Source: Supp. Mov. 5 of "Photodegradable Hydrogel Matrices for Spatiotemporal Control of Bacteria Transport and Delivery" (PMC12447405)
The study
The authors form a photodegradable PEG hydrogel in a microfluidic channel between a nutrient (TSB) source well and a nutrient-poor sink well, degrade chosen areas with patterned 365 nm light, and study how Bacillus subtilis added to the sink well behaves in it.

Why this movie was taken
It is one of three with different light doses in the middle region. Dashed boxes mark the exposed areas: 168 mJ/mm² at each end (fully degraded, liquid) and 12.6 mJ/mm² in the middle (partially degraded, 220 × 101 µm). One end region adjoins the sink well; the other is the 110 × 101 µm "delivery" region. The frames do not label which is which; the paper's channel layout suggests sink to the right, delivery to the left. Bacteria express GFP (green). Red fluorescent 1 µm polystyrene beads, a non-motile control, were mixed in at about 10 per cell. Time-lapse fluorescence, 20× objective; 6 frames, printed clock 0.5 to 10 h. Scale bar 100 µm.

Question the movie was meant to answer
Where are cells and beads found in the three regions over time, and do their numbers change?

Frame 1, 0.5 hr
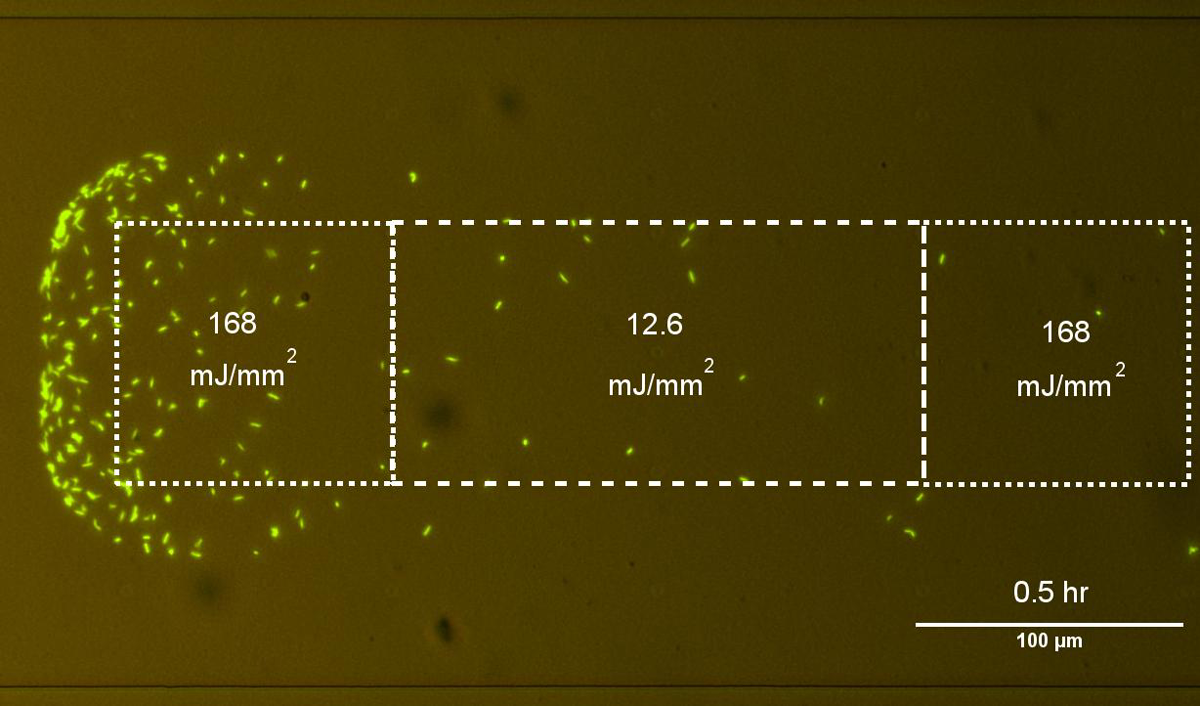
*Bacillus subtilis* is a rod-shaped, flagellated swimmer that senses amino acids and other attractants through chemoreceptors and biases its runs and tumbles up a gradient. Here, TSB diffusing through the PEG gel from the source well should create such a gradient. Intact gel has a mesh far too fine for a cell, so bacteria can travel only where light has cut the network. The experiment probes whether cells can cross a partially degraded middle segment that may still hinder them, with 1 µm beads showing how far passive drift and diffusion alone would carry a similar-sized particle.

By 0.5 h, GFP-expressing cells have already crowded into the left region, roughly 200 of them against about 20 in the middle and only a few at the right. They are densest along its rounded far wall, where intact gel probably stops them. This wall lies some 25–30 µm outside the exposure box, so degradation or softening apparently spread beyond the pattern.

If the sink is at right, as the layout suggests, cells crossed the middle quickly and gathered facing the nutrient source. That fits chemotaxis; half an hour allows too little growth to build this crowd from a few arrivals. Most are separate short rods, and no beads are evident, but one still frame cannot show swimming or exclude flow.

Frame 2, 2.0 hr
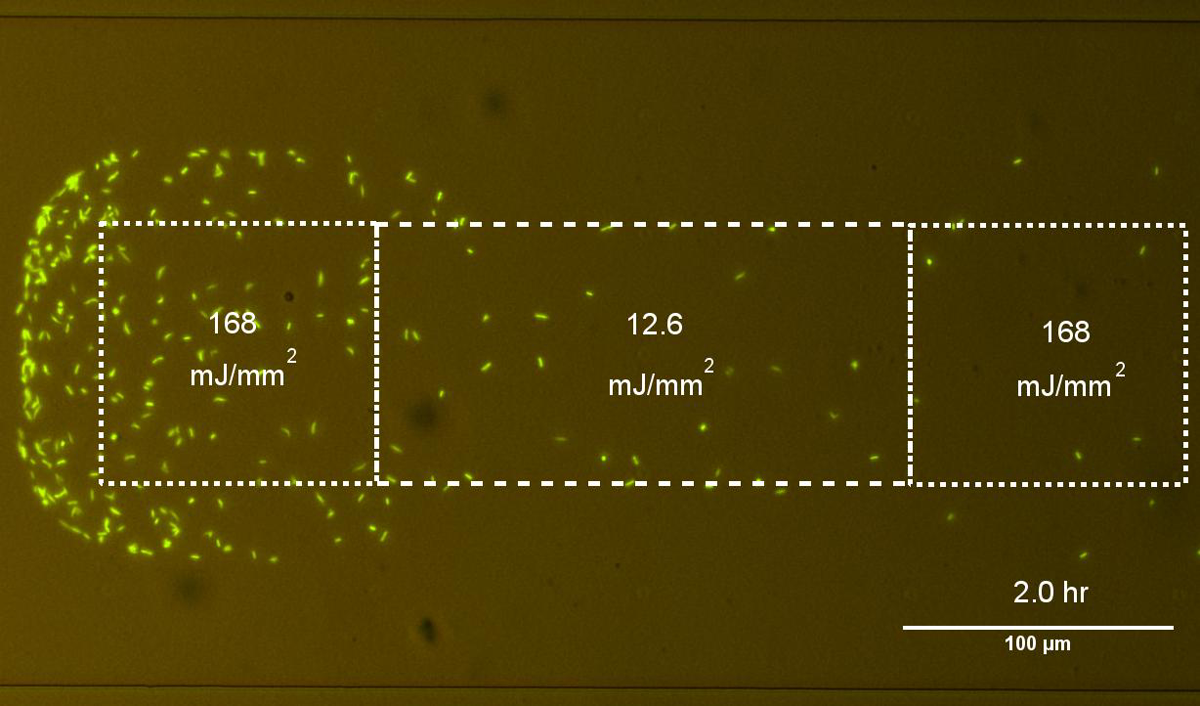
The *B. subtilis* population keeps its bias toward the left region but spreads out within it. The far wall is still the most crowded place, though its densest clumps have loosened, and more cells now occupy the interior and the margins near the junction with the middle. Continued swimming plus a weaker local gradient, perhaps flattened as cells consume attractant, could explain this.

The left region still holds about 200 cells; the modest overall rise, near 10%, comes mainly from the other two regions. In rich medium *B. subtilis* can double in about 20–30 minutes [PMC12575088], so 1.5 h could have multiplied the crowd several-fold. Growth is probably slowed by lag or limited nutrient or oxygen, although cells leaving could mask some division.

The middle now holds about 30 cells, half as many again as before, and the right has gone from about four to nine. New entry from the sink and spread back out of the left region could both supply them. Middle cells stay almost entirely within the exposed strip, several along its edges, whereas cells at both ends lie well outside theirs. This supports spread beyond the pattern at the high dose. The left wall has barely moved, and no beads are evident.

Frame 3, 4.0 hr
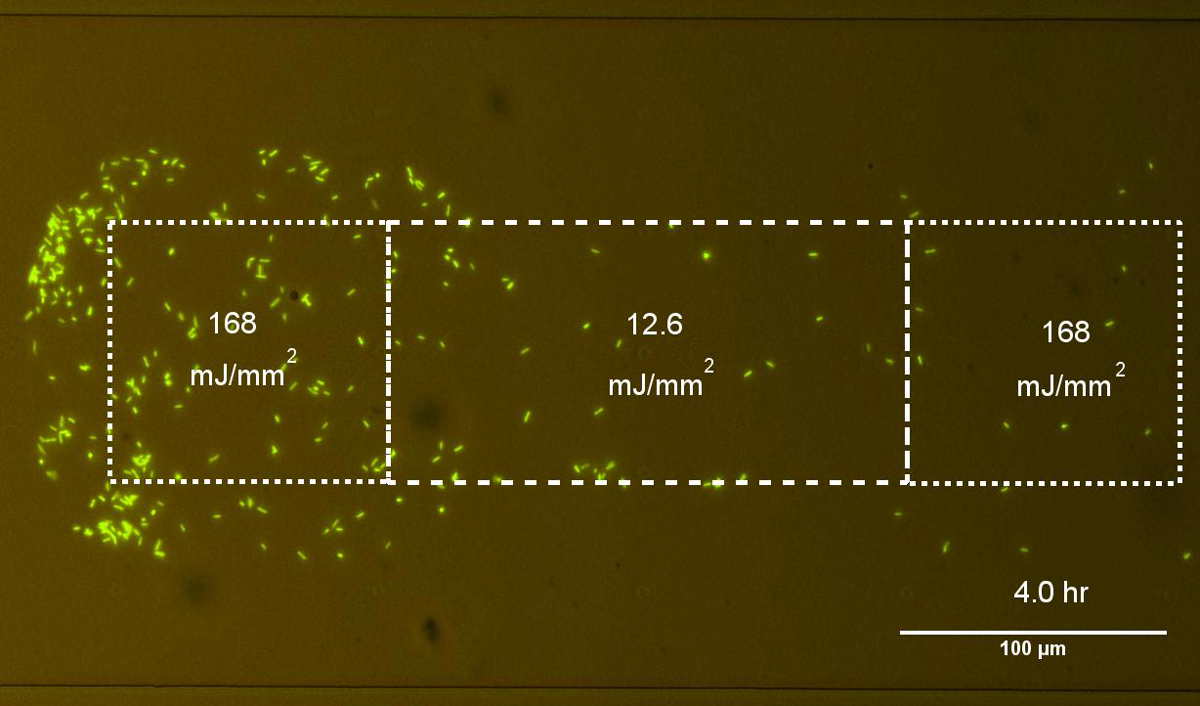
*B. subtilis* cells are now at their most widespread so far, as the partially degraded passage fills. The middle has risen from about 30 to about 50 cells, roughly 40 of them inside the exposed strip, including a small group at its lower edge. The right also rises slightly, to a dozen or so. Most middle cells lie in the third nearest the left region, so some have probably drifted back out of the crowd there, while others may be new arrivals from the sink. Two-way traffic would mean that the partially cut gel slows cells without letting them pass in one direction only.

The left population regroups and grows a little, by perhaps 10–15%. The nearly continuous band along the far wall has broken into dense patches on its upper and lower shoulders, leaving the stretch between them sparse, while more cells occupy the half nearest the middle and small knots appear in the interior. If the nutrient source lies beyond this wall, the thinned centre argues against a steady pull straight toward it. Local attractant depletion, or cells sticking to each other or to softened gel, could explain the patches; division in place may add to the small knots.

The whole field gains about a fifth more cells in two hours, far less than free growth in rich medium would give. Rods keep a typical length near 2 µm, so cell size gives no sign of starvation. No beads are evident.

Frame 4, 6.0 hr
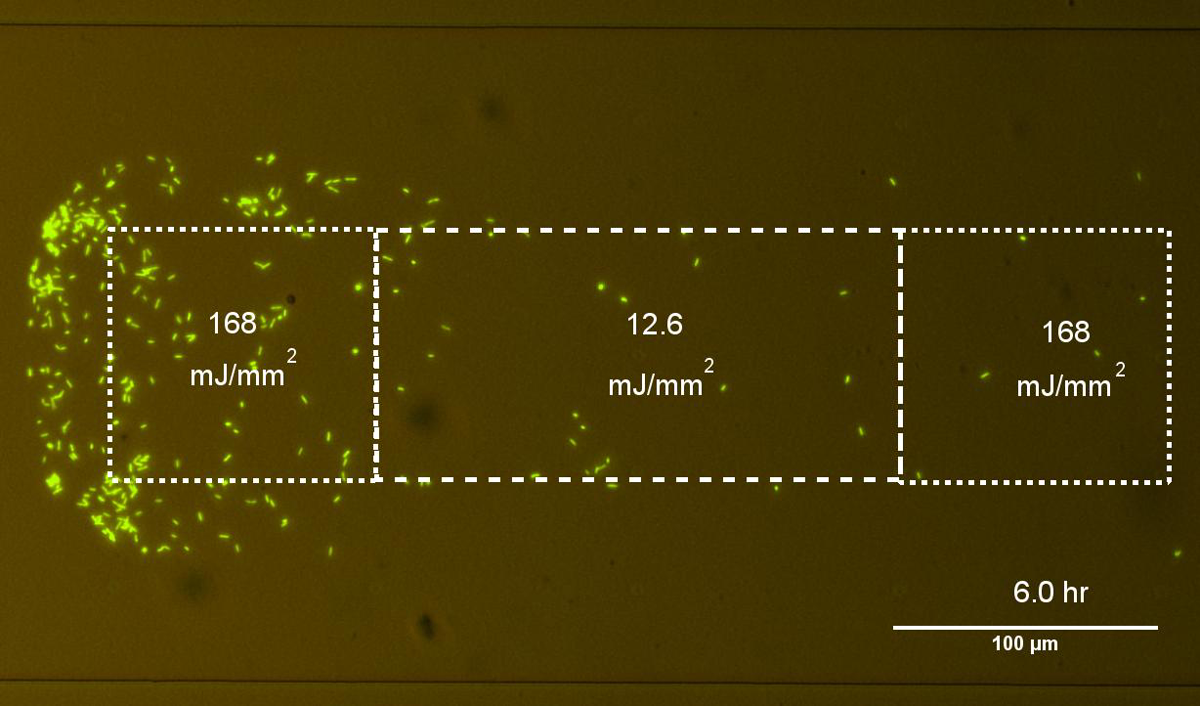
The *B. subtilis* population has shifted back toward the far wall of the left region. Cells now line the previously sparse stretch between the two shoulders, while the half of the region nearest the middle has thinned by about a fifth. The gap at 4 h was therefore temporary and is no evidence against attraction to this wall. Renewed chemotaxis toward TSB could explain the shift, but so could random swimming with longer residence at the wall.

The upper and lower shoulders have stayed crowded, and compact knots now sit at the lower wall and beyond the upper edge of the exposure box. Adhesion, trapping in softened gel or local division could hold cells there. Total numbers on the left look similar or only slightly higher, so net growth remains weak.

The middle has lost more than a third of its cells, falling from about 50 to about 30, mostly from the third nearest the left region. A small group persists at its lower edge, and the right has dropped to about six. The loss exceeds any gain on the left, so some cells probably left the field toward the sink, though others may have moved on leftward while few new ones entered. No beads are evident.

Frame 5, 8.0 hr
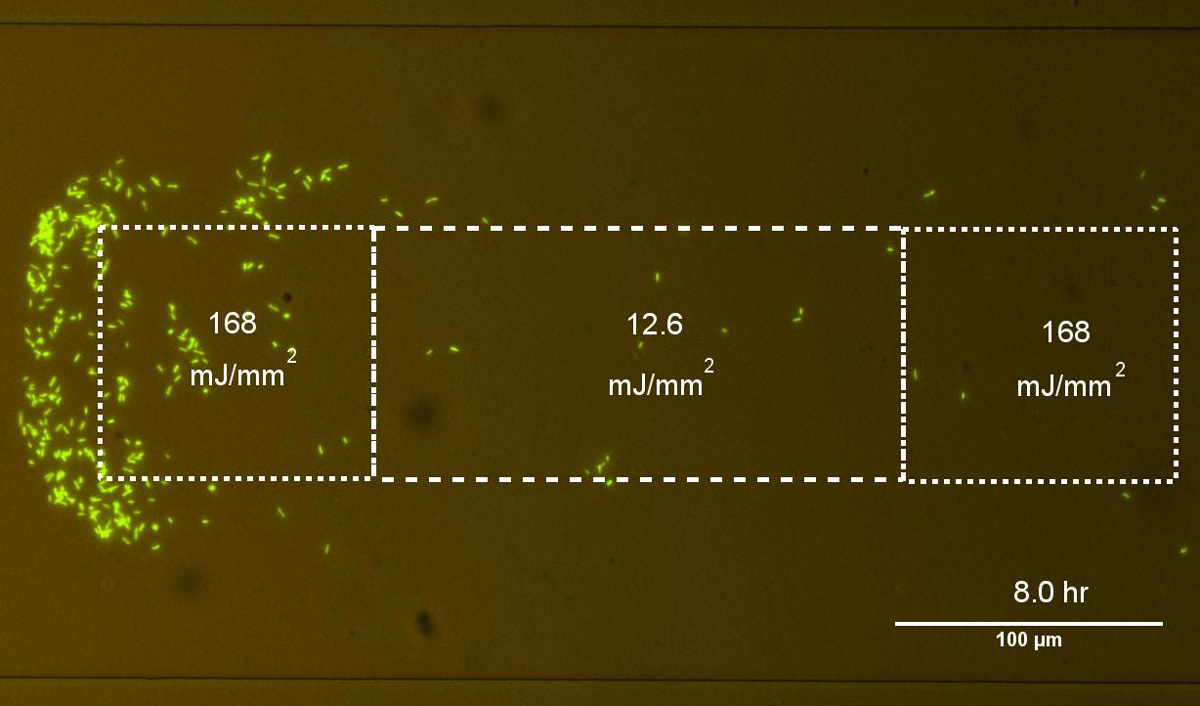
The *B. subtilis* population has continued the redistribution begun by 6 h. The far wall of the left region is now more crowded, especially along its lower half, while the side of the exposure box nearest the middle is down to about a dozen cells. The same direction over successive intervals makes a temporary fluctuation less likely. Renewed chemotaxis toward TSB fits, but so does random swimming with long residence at the wall.

Not all cells are redistributing: the shoulder crowds, the knot beyond the upper edge and the small group at the middle's lower edge remain in place, the last in nearly the same arrangement. These cells are probably adhered or trapped in softened gel, perhaps dividing locally.

The middle falls from about 30 cells to roughly 15, with the right still below ten. Cells are leaving the middle faster than they are replaced. The loss of about 15 nearly matches the modest gain on the left, and the number in the whole field hardly changes, so leftward movement alone could explain the shift without net growth. Some cells may still have returned toward the sink, with division on the left making up the difference. No beads are evident.

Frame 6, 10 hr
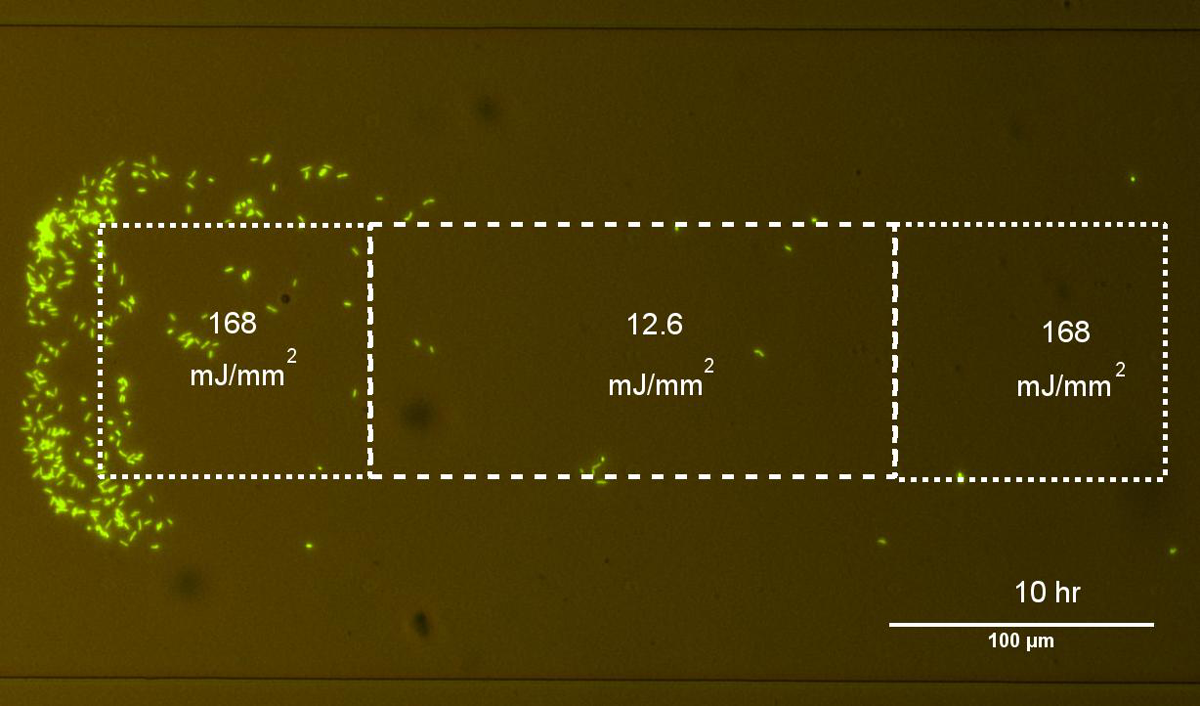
The *B. subtilis* population remains concentrated along the far wall of the left region, with little sign of net growth. The upper shoulder is more crowded, while a small gap has reopened near the wall's midpoint. The shift toward the wall therefore seems to be levelling off into local exchange.

The knot beyond the upper edge has thinned, so, contrary to my 8 h note, many of its cells were not permanently held. In contrast, the group at the middle's lower edge keeps nearly the same arrangement and number, suggesting trapped or adhered cells that are barely dividing.

The middle falls further, to about a dozen cells, and the right to about four. The passage is draining, probably because few new cells enter, while the left retains its crowd. That asymmetry fits chemotactic retention near TSB, though wall trapping could contribute. No beads are evident even in the right region, so their absence on the left cannot by itself show that the middle excludes them.

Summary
*Bacillus subtilis* swims by rotating flagella and biases its runs toward attractants, here probably TSB components diffusing through the gel. Intact PEG mesh blocks cells, so the light-cut regions form their only path. If the sink is at right, as the layout suggests, cells had crossed the partially degraded middle by 0.5 h: about 200 occupied the left region, densest at its far wall, with about 20 in the middle. The crossing itself preceded the first frame.

At 2 h the left population was more spread out and the middle held about 30 cells. At 4 h cells were most widespread: the middle peaked at about 50, mostly near its left end, while the left wall band broke into patches. From 6 to 10 h the band refilled, the side of the left region nearest the middle thinned, and the middle drained to about a dozen cells. Left-hand numbers rose only modestly, so net growth was weak. Chemotactic retention fits this pattern, but wall trapping or late loss of motility could also produce it.

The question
This movie answers the question clearly for broad cell distribution, and only partly for transport and beads. Cells are concentrated in the left region in every frame, rising modestly from about 200 at 0.5 h to perhaps 250–300 at 10 h, though crowding makes counts approximate. The middle rises from about 20 to 30 at 2 h and 50 at 4 h, then falls to about 30, 15 and 12 at 6, 8 and 10 h. The right follows the same course at lower numbers, from four to about a dozen at 4 h and back to three or four. No beads are evident in any region. In the companion movie with a 42 mJ/mm² middle, red particles, presumably beads, do appear at 8–10 h, some in the middle, so beads can be seen in such recordings. Because none reach even the right region here, this movie cannot show that the middle excludes them. Crossing direction and region identities remain inferred.

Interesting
1. Some cells may become sessile. The group at the middle's lower edge keeps nearly the same arrangement from 6 to 10 h, and groups inside the left region stay in similar places from 8 to 10 h, unlike the early reshuffling. Adhesion, gel trapping or loss of flagellar motility could explain this. Confidence is moderate for reduced movement, low for cause. Test with fast tracking, a flagellin (*hag*) reporter and matrix (*eps*) mutants.

2. The population gains far less than expected in rich medium: probably less than one net doubling in 10 h. In both companion movies, which began with fewer cells on the left, left-hand numbers rose about threefold, so larger gains are possible in these devices. Nutrient or oxygen limitation could restrain division here, fewer cells may have entered late, or losses could mask growth. Confidence is high for weak net gain, low for mechanism. Test with lineage tracking, a ribosomal promoter reporter, viability staining and added TSB or oxygen.

3. Cells occupy a rounded zone about 25–30 µm beyond the left box, and its wall barely moves. Both companion movies show a similar rounded margin around this high-dose region. Light or radical spread probably softened extra gel early, and the bacteria do not visibly erode it afterward. Confidence is moderate. Test by mapping gel stiffness and tracer entry without cells.

